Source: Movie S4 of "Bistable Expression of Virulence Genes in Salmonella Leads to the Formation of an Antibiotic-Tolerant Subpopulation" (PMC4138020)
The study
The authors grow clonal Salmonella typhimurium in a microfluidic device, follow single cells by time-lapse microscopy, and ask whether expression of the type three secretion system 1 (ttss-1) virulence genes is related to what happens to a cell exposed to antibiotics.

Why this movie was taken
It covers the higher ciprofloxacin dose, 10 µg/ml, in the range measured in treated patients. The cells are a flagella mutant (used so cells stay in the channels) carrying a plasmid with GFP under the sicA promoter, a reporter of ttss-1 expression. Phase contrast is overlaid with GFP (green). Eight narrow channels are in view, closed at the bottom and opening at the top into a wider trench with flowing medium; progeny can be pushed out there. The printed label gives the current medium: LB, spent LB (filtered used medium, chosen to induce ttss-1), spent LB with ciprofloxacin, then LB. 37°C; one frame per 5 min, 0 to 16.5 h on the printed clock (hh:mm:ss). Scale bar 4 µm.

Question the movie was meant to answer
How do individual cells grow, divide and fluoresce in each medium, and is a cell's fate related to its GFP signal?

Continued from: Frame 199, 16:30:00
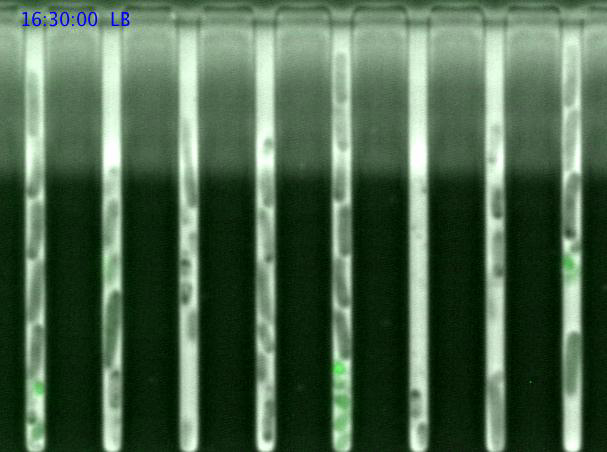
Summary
These clonal *Salmonella* vary in ttss-1 expression, growth and drug survival. In fresh LB, lineages doubled in roughly 20–35 minutes and leftover GFP faded, consistent with dilution. Spent LB stalled growth from about 02:20, probably through starvation signalling. Recovery was uneven, and division outpaced elongation, leaving shorter cells. From about 04:00, sicA-driven GFP appeared in part of the population, mostly as kin groups in the first, fifth and eighth lineages, where positive cells were short and slow-growing.

Ciprofloxacin, present by 05:10, halted net growth in both states by about 08:00, presumably through topoisomerase-linked DNA breaks and starvation. From 06:15 single dark or weakly positive cells abruptly condensed, as fluoroquinolone-damaged E. coli do (PMC8055701). After LB returned at 08:05, sustained elongation took about an hour to emerge. A few cells, mainly from positive groups, became long as their GFP faded; divided descendants appeared from 10:25, consistent with repair and relief of SOS-blocked division. Other positive cells lost GFP and outline from 10:05, probably by lysis. By 16:05 three lineages were producing regular rods, while most other cells remained arrested, lysed or left unresolved.

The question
The movie answers it partly. Growth and GFP by medium are clear: fast, mostly dark growth in LB (00:00); slower growth with reductive division (03:15), then patchy induction (by 05:05) in spent LB; arrest and single-cell collapse under drug (06:15–08:00); and rare recovery in LB (10:25–16:30). Fate is associated with GFP: sustained division came only from groups positive before or during exposure. In the first channel, the positive inner segment yielded a survivor whereas dark kin beside it did not. Yet most positive cells failed to regrow, some elongated without dividing (second channel), survivors are few and related, some cells left with fate unknown, and slow growth accompanies expression. Causation and a reliable survival rate cannot be established.

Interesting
1. Induction clustered by family, while the once-positive sixth lineage stayed dark in spent LB, with only one faintly positive cell under drug. Switch bias may be inherited over a few generations but erased by growth in LB. Clustering is clear, inheritance moderately likely; local medium could contribute. Test: track pedigrees across many channels and compare sister correlations with unrelated cells at matched depth.

2. A weakly positive cell in the second lineage condensed to under 2 µm under drug, re-expanded to about 4 µm within five minutes of LB's return, then grew to about 7.5 µm without dividing. Condensation may therefore be reversible in some cells. The length changes are clear, the osmotic cause uncertain, because the channel mouths shifted outward at every medium switch, so lineage-wide expansion at 08:05 is probably partly mechanical. Test: image every few seconds with a membrane-integrity dye, switching to osmolarity-matched LB or repeating the flow change alone.

3. Some compact, bright cells kept GFP for over eight hours after drug removal without dividing, while kin regrew. They could be deep persisters, or intact but irreparably damaged. Persistence is clear; viability is unknown. Test: image longer with a membrane-integrity dye, an SOS reporter and a second, inducible fluorescent protein to detect fresh synthesis.

